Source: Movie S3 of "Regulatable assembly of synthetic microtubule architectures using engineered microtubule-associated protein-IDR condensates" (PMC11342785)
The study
The authors take TPPP, a small microtubule-binding protein from oligodendrocytes with a folded CORE domain flanked by disordered regions, and test in vitro and in living cells how its parts, and unrelated disordered sequences, affect its behaviour on microtubules.

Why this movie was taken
It belongs to a series in which TPPP fragments are fused to mCherry and Cry2WT, a protein that oligomerizes under blue light (the OptoDroplets method). Here a living NIH3T3 cell expresses the CORE domain alone (residues 45–166, both disordered flanks removed) and is stimulated with blue light (475 nm). Red: the mCherry-tagged CORE fusion. Green: SiR-tubulin, a live microtubule stain. The last frame is a single merged view; whether separate channels appear earlier is unsure. The movie opens with a text card, not data. The printed clock reads 00:05:00 at the end, probably 5 min; frame interval not stated. 60x objective; scale bar 20 µm.

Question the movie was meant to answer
Does the distribution of the CORE fusion, or its relation to microtubules, change during blue-light stimulation, and if so how?

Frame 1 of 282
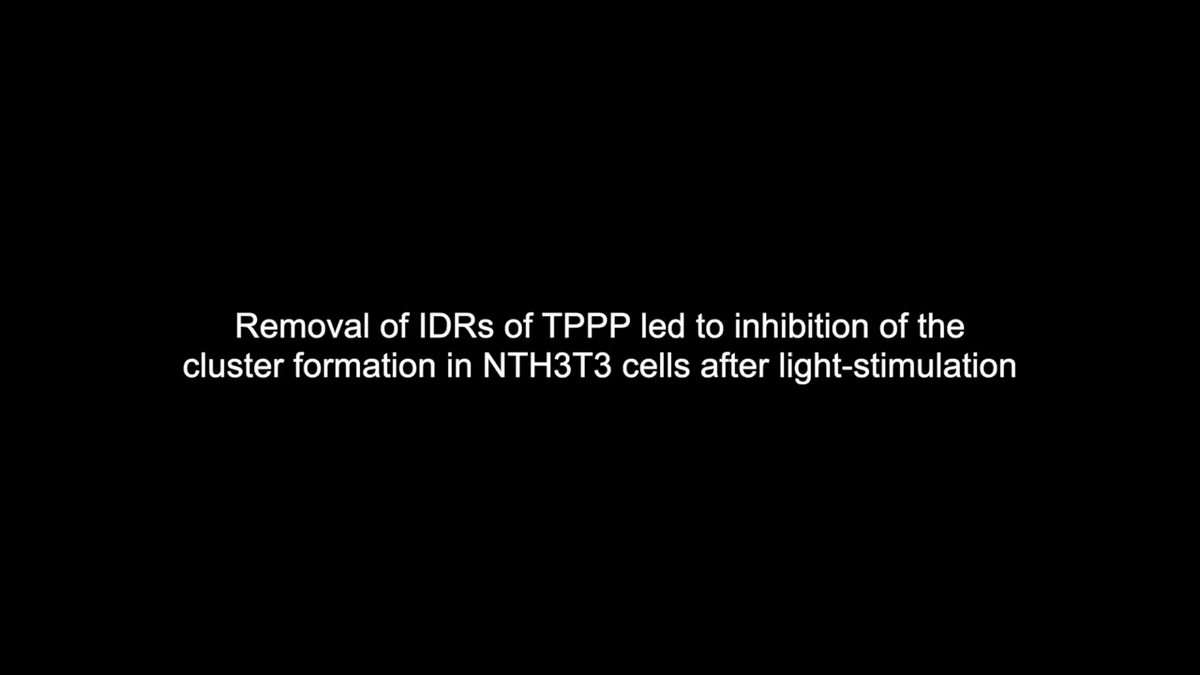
The system is a fibroblast's microtubule network together with a light-responsive version of TPPP's middle part. In oligodendrocytes, TPPP binds and bundles microtubules, supporting the long processes that make myelin. In other work the microtubule-binding sites lie mainly in the disordered flanks, and the CORE alone does not bind the network although it can still pair with itself (PMC4542545, PMC5225419). The flanks may also add weak, multivalent contacts that help molecules gather. Here the NIH3T3 cell makes only the CORE, fused to mCherry and Cry2WT. Blue light excites Cry2's flavin and drives it to self-associate, typically within seconds to minutes. On its own, mCherry-tagged wild-type Cry2 clusters little (PMC5482817), so visible assemblies tend to need help from the attached protein. The test is therefore whether the CORE, without its flanks, can turn Cry2 association into clusters, on microtubules or in the cytosol. SiR-tubulin reports the polymer, though it is a taxane-based probe and may itself stabilize microtubules.

No cell is visible yet, so the state of the CORE fusion and the microtubules before stimulation is unknown. The opening card gives only the authors' conclusion, that removing the disordered regions inhibits cluster formation. If that holds, mCherry should keep its starting distribution, most likely diffuse, without gathering into new puncta; bright puncta that appear and grow would argue against it.

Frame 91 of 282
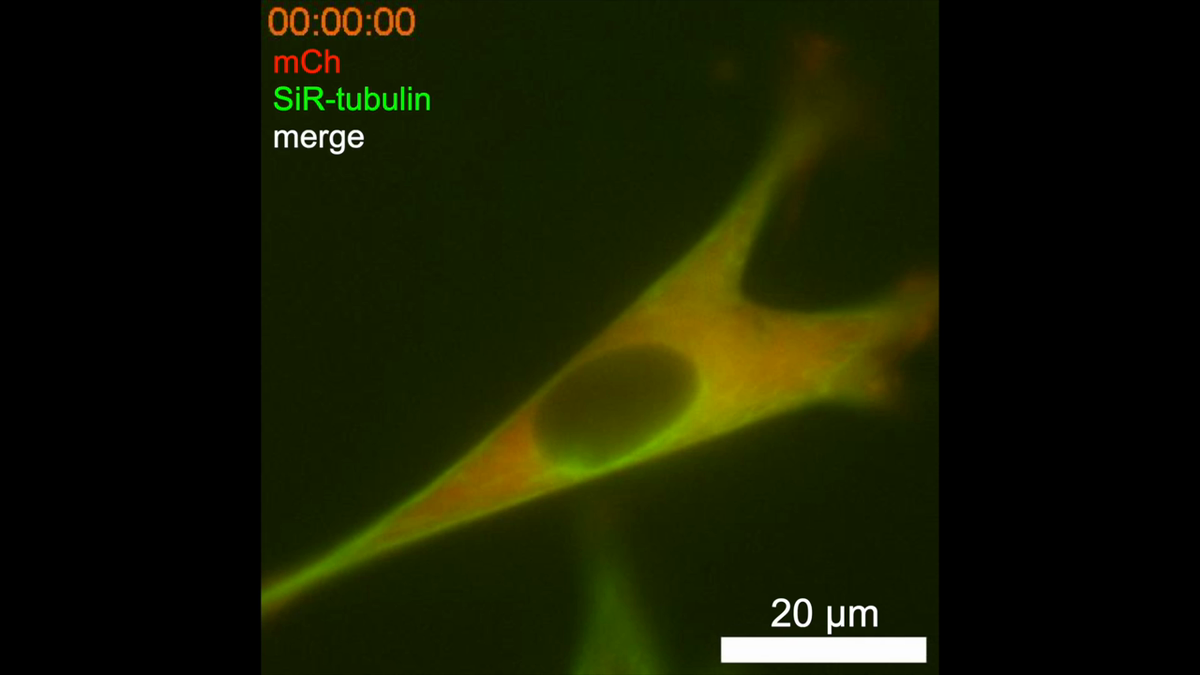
At the clock's zero, the CORE fusion is spread through the fibroblast's cell body as a smooth pool with no distinct puncta, so this cell starts without visible clusters there. mCherry is uneven only at the thin edges: soft bright spots mark the tips of the processes, and a faint round spot lies just beyond the upper process, so none of these can be a response to light. SiR-tubulin is strongest in a patch and band hugging one side of the nucleus, probably microtubules gathered near the centrosome, and along the edges of the cell body and its long tail. mCherry does not peak there. It is about equally strong in the cytoplasm on both sides of the nucleus, and tailward it stands out mainly because SiR-tubulin is weaker. Much of the CORE is therefore probably unbound or only weakly attached, in line with the mostly homogeneous cytosolic CORE seen in other cells (PMC5225419), although out-of-focus blur could hide a thin coat on single microtubules.

The nucleus holds about a third of the cytoplasmic mCherry signal, much the same fraction as SiR-tubulin, so most of it is probably blur from cytoplasm above and below. The fusion, roughly 100 kDa by my estimate, is probably too large to diffuse readily through nuclear pores. A neighbouring cell shows tubulin with little mCherry, so it probably expresses little fusion. Any response to blue light must be judged against this diffuse baseline.

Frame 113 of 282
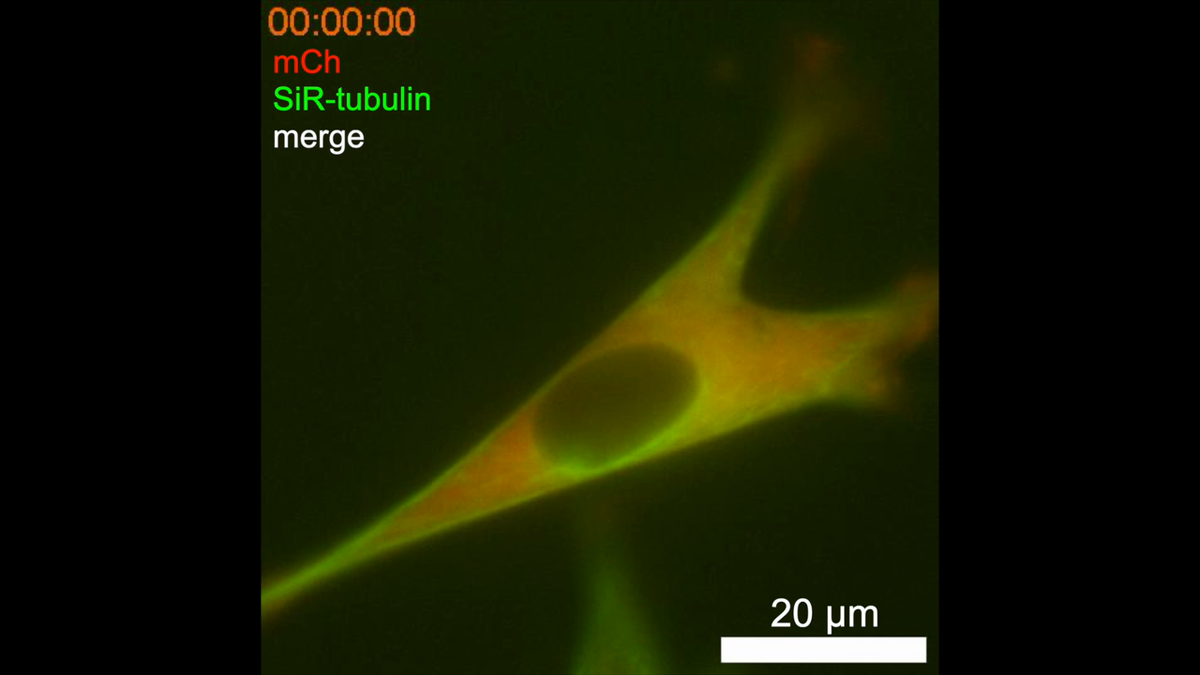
The CORE fusion and the microtubules are unchanged, but this says nothing yet about the response to blue light. The printed clock still reads zero and the cell's outline, nucleus and fine texture all match, so this is most likely the same starting image held on screen. The smooth mCherry pool is therefore still only a baseline and cannot count as evidence that the CORE resists clustering.

The baseline does show one more thing. In the broad end of the cell opposite the tail, SiR-tubulin picks out a few fine strands, probably microtubules or small bundles running toward the cell edge. mCherry does not form matching bright lines along them, which fits the earlier reading that much of the CORE is unbound or weakly attached, though the merged view could hide a faint coat. If light-driven Cry2 association raised the CORE's avidity for tubulin, these strands are one place where new mCherry lines or puncta might appear.

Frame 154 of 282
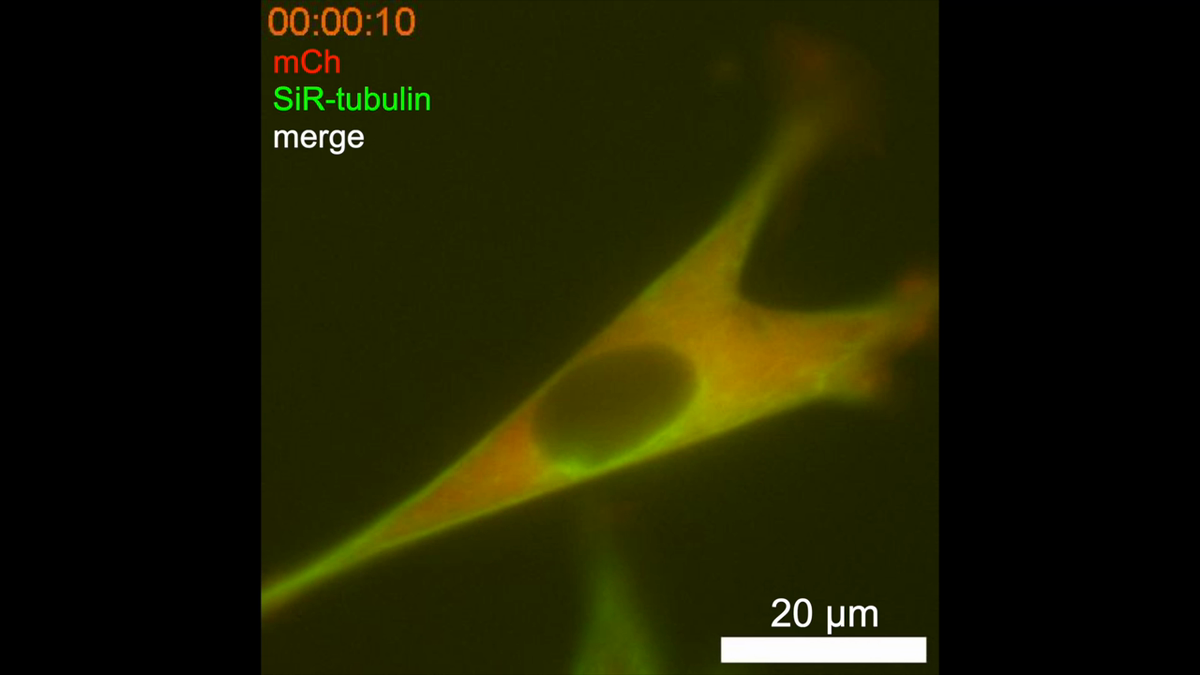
The CORE fusion has not visibly clustered after what is probably the first 10 s of stimulation. mCherry remains a smooth cytoplasmic pool on both sides of the nucleus and largely kept out of it, and no new puncta or lines follow the SiR-tubulin strands. This is already informative: in the paper's companion movie, full-length TPPP on the same Cry2 module breaks into many puncta by its 10 s image. Small CORE oligomers could still be forming below the resolution of this image, and visible assembly may simply be slower, so it is not yet proof that the CORE resists clustering.

The cell is alive and moving at its edges. The mCherry-rich tip of the upper process has changed shape and spread into a broader haze, probably a ruffling or out-of-focus protrusion, which such cells can remodel within seconds. In the broad end, the thin sheet of cytoplasm at the lower corner draws in by about 1 µm, and a short SiR-tubulin segment near that edge stands out more clearly, perhaps a microtubule bundle shifting or coming into focus. The brightness also rose in cell-free areas, so it does not report CORE accumulation.

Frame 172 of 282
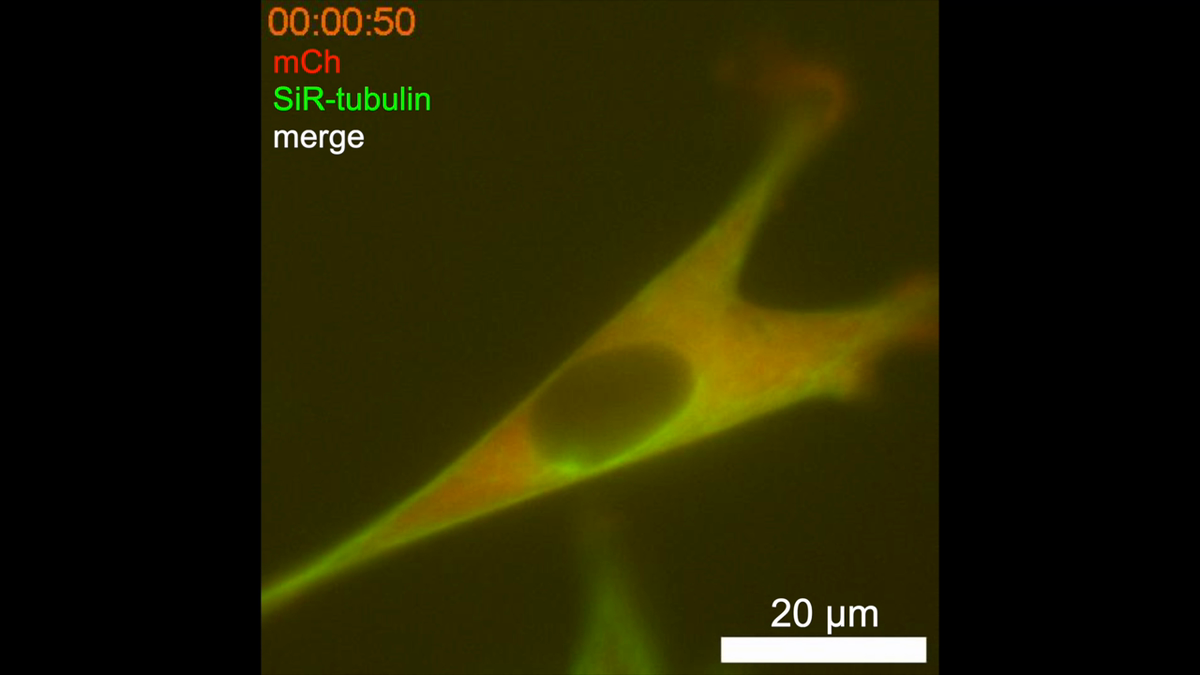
The CORE fusion still has not clustered after about 50 s of blue light. mCherry stays smooth in the cell body and forms no lines along the SiR-tubulin-rich band beside the nucleus. The companion full-length TPPP cell is full of puncta by this time, so the negative result now carries more weight, though small oligomers would be missed. The cell's mCherry signal has already fallen by roughly a sixth, with nothing bright to account for the loss; bleaching is likely. The SiR-tubulin patch beside the nucleus tightens and stands out more, from about 1.4 to 1.6 times the cell body, either a denser microtubule focus or a small focus shift; mCherry does not gather with it.

The edges change most. In the upper process, the diffuse tip gathers into a thin curved mCherry rim by about 20 to 30 s, which then draws in to a hook by 50 s. A continuous rim that follows the cell edge and has little SiR-tubulin is probably a folding or retracting ruffle, driven by actin and filled with cytosol, rather than a CORE assembly; without a volume marker, local enrichment cannot be excluded. At the broad end the thin lower corner keeps withdrawing, 2 to 3 µm since the start, so a notch opens between it and the tip. The short tubulin segment there has become less distinct as that edge reshapes, consistent with a shift in position or focus.

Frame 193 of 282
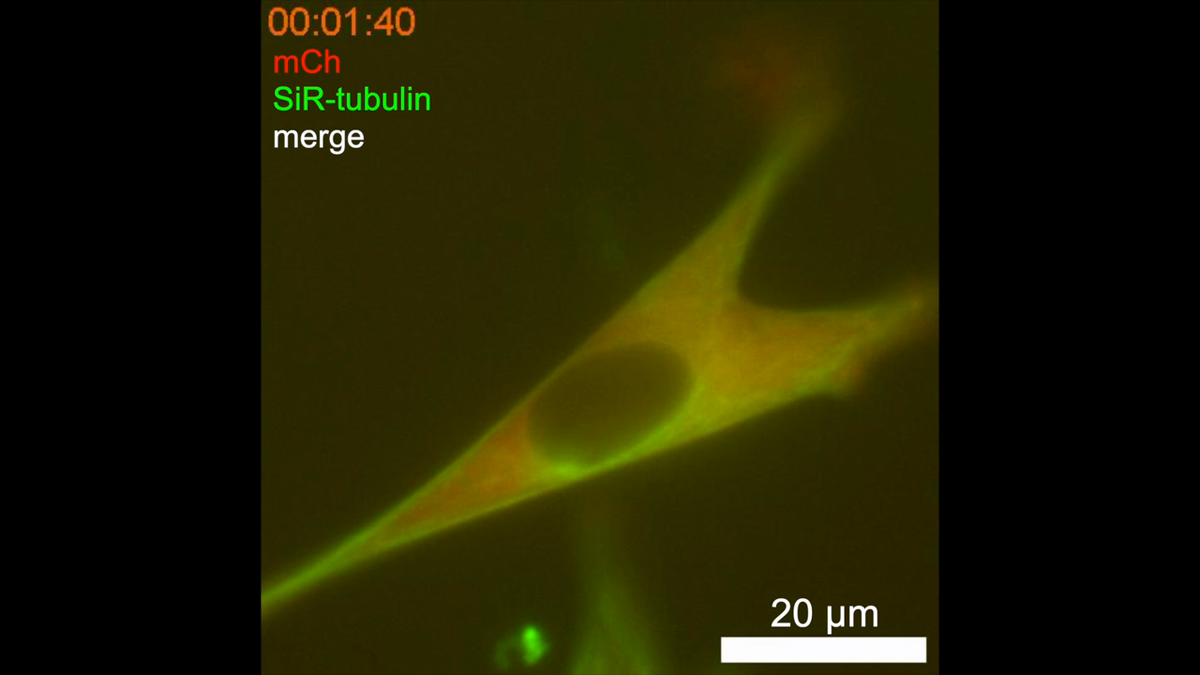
The CORE fusion still stays dispersed at 1 min 40 s. mCherry remains smooth through the cell body, with no puncta there and no lines along the SiR-tubulin band, which also keeps its arrangement. Continued light has therefore not visibly raised the CORE's avidity for microtubules or for itself. About 30% of the starting mCherry signal is gone, against about 10% of SiR-tubulin, which points to bleaching of mCherry rather than to the cell leaving focus.

The hooked mCherry rim on the upper process softens from about 1 min and becomes a diffuse haze by 1 min 20 s. Such quick dissolution while the light is presumably still on supports the ruffle reading, since a Cry2-driven assembly would be expected to persist or grow; loss of focus may contribute. The process at the broad end also narrows, leaving a small mCherry-rich spot at its tip by 1 min 40 s. This is probably cytosol in a folding edge, but it is worth following as a possible cluster.

The bright SiR-tubulin body beside the neighbouring cell lies outside the expressing cell and lacks obvious mCherry, so it is probably drifting, dye-laden debris.

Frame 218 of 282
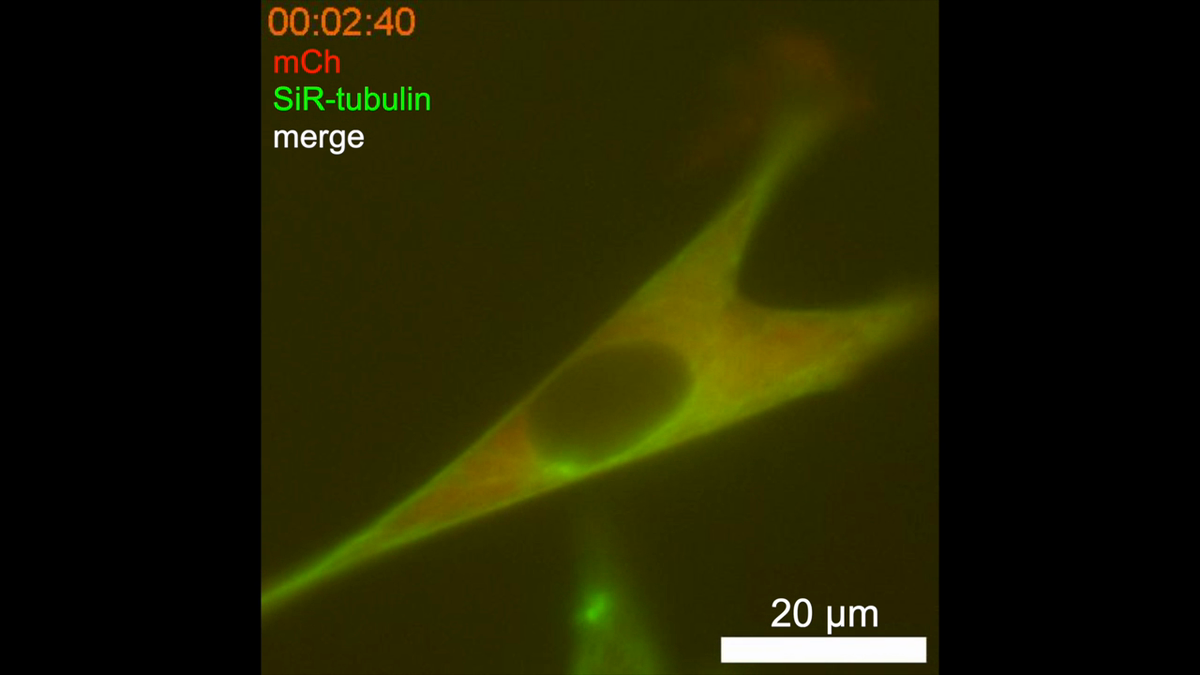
The CORE fusion remains dispersed at 2 min 40 s, and the one candidate cluster has not held up. The small mCherry-rich spot at the tip of the broad-end process is gone by about 2 min, while what remains of the neighbouring corner gradually smooths and draws in. A growing Cry2 assembly should have persisted under continued light, so the spot was more likely cytosol in a folding edge, though loss of focus could contribute.

In the cell as a whole, mCherry has fallen by about 40% since the start while SiR-tubulin has lost about 15%, without any bright puncta to account for the loss. Photobleaching is the likely cause, since mCherry also fades in the companion full-length TPPP movie. Tailward of the nucleus, faint SiR-tubulin strands cross the cytoplasm, yet mCherry forms no clear matching lines. The microtubule-rich band beside the nucleus also holds its place, so light has not visibly recruited the CORE to microtubules or reorganized them.

The bright SiR-tubulin body moves over the neighbouring cell, as loose debris would, although attachment to that cell's surface is possible.

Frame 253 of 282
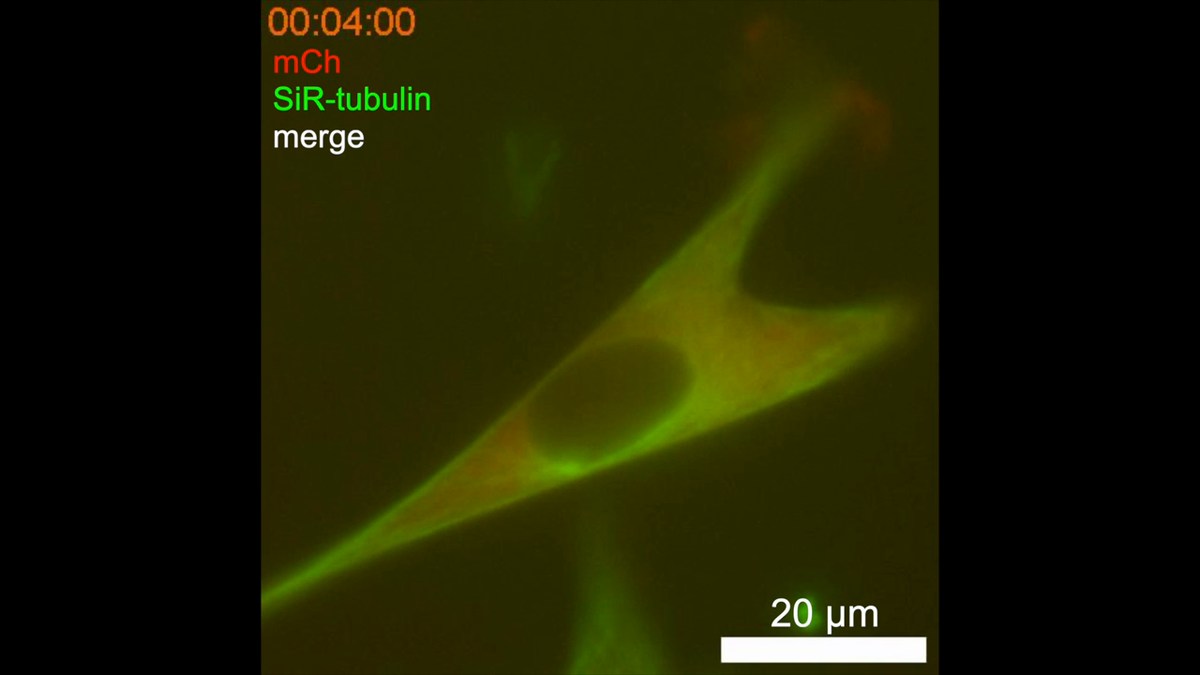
The CORE fusion is still dispersed after 4 min of light. mCherry stays smooth through the cell body, with no puncta and no lines along the SiR-tubulin band beside the nucleus, which keeps its position. Slow assembly is now a less likely explanation for the negative result; more probably, Cry2 association without the flanks yields only oligomers too small or too short-lived to see. mCherry has dropped to about half its starting level without gathering in the cell body, consistent with bleaching, which lowers the chance of noticing faint new clusters.

The upper process remains the active site. From about 3 min 30 s its mCherry haze sharpens along one side of the tip, and by 4 min it forms separate patches beyond the end of the SiR-tubulin-rich shaft. The outermost is a curved patch about 2 µm across that brightens between 3 min 40 s and 4 min. Such a changing, microtubule-poor fringe is probably another ruffle filled with cytosol, although the outermost patch is worth following as a possible cluster. The broad-end process draws in slightly, a modest retraction.

The bright SiR-tubulin body leaves the neighbouring cell and changes shape as it goes, so attachment there now looks unlikely and drifting debris is favoured.

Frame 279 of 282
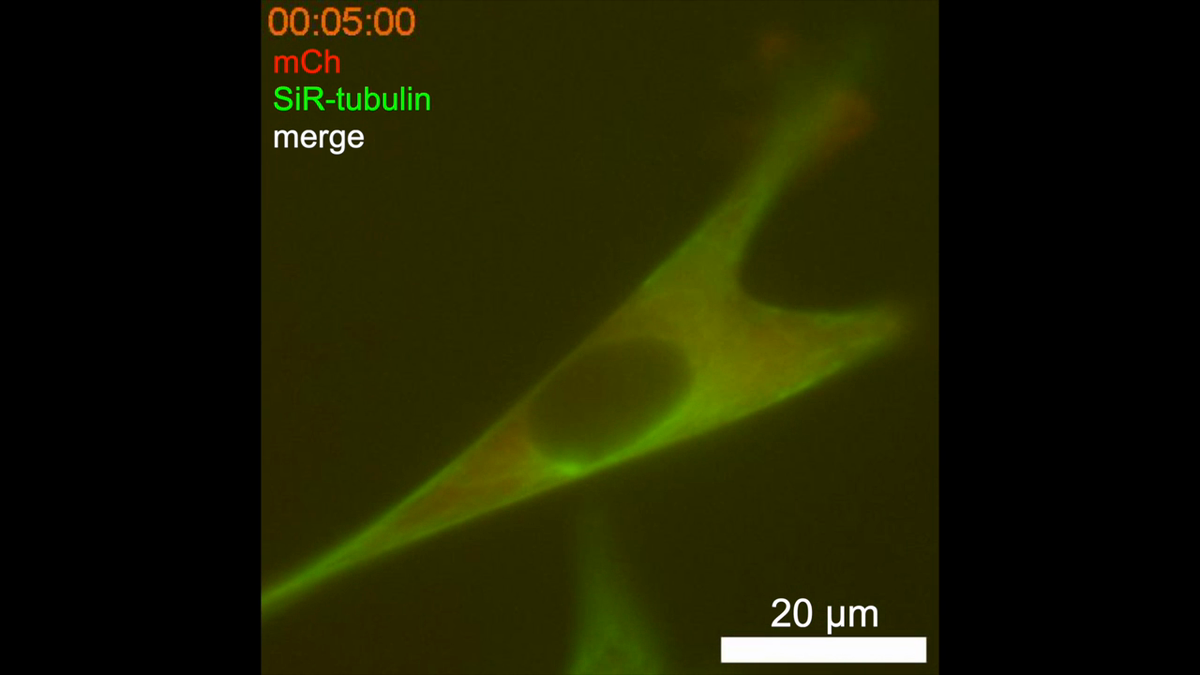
After 5 min of blue light the CORE fusion is still dispersed in the cell body, so this cell answers the movie's question with no visible change. mCherry remains a smooth pool at a little under half its starting level, without puncta there. A faint mCherry bump now shows over the bright SiR-tubulin patch beside the nucleus, but spill-over from SiR-tubulin, more noticeable as mCherry bleaches, is enough to explain most of it. The result fits the idea that Cry2 association and the CORE together provide too few contacts for visible assembly, the flanks probably supplying the rest. The companion full-length TPPP cell clusters early, so the light can work on this module, but one cell cannot show that Cry2 was activated here or that expression was high enough.

On the upper process, the mCherry fringe softens and draws in against the shaft by 5 min. The outer curved patch persists for about a minute, drifting roughly 2 µm and softening, but dimming no faster than the cell bleaches. It does not grow or become round, so a thick fold of the edge is favoured, though a small assembly cannot be excluded. Along both free edges of the broad end, SiR-tubulin sharpens into thin lines, probably microtubules brought up against the smoothed edge as it retracts; mCherry does not match them. A dim SiR-tubulin body drifted up to the upper process beforehand, so the faint SiR-tubulin haze now beyond its tip is more likely debris than microtubule growth. The brighter body tumbles and leaves the field by 4 min 50 s, confirming that it was loose.

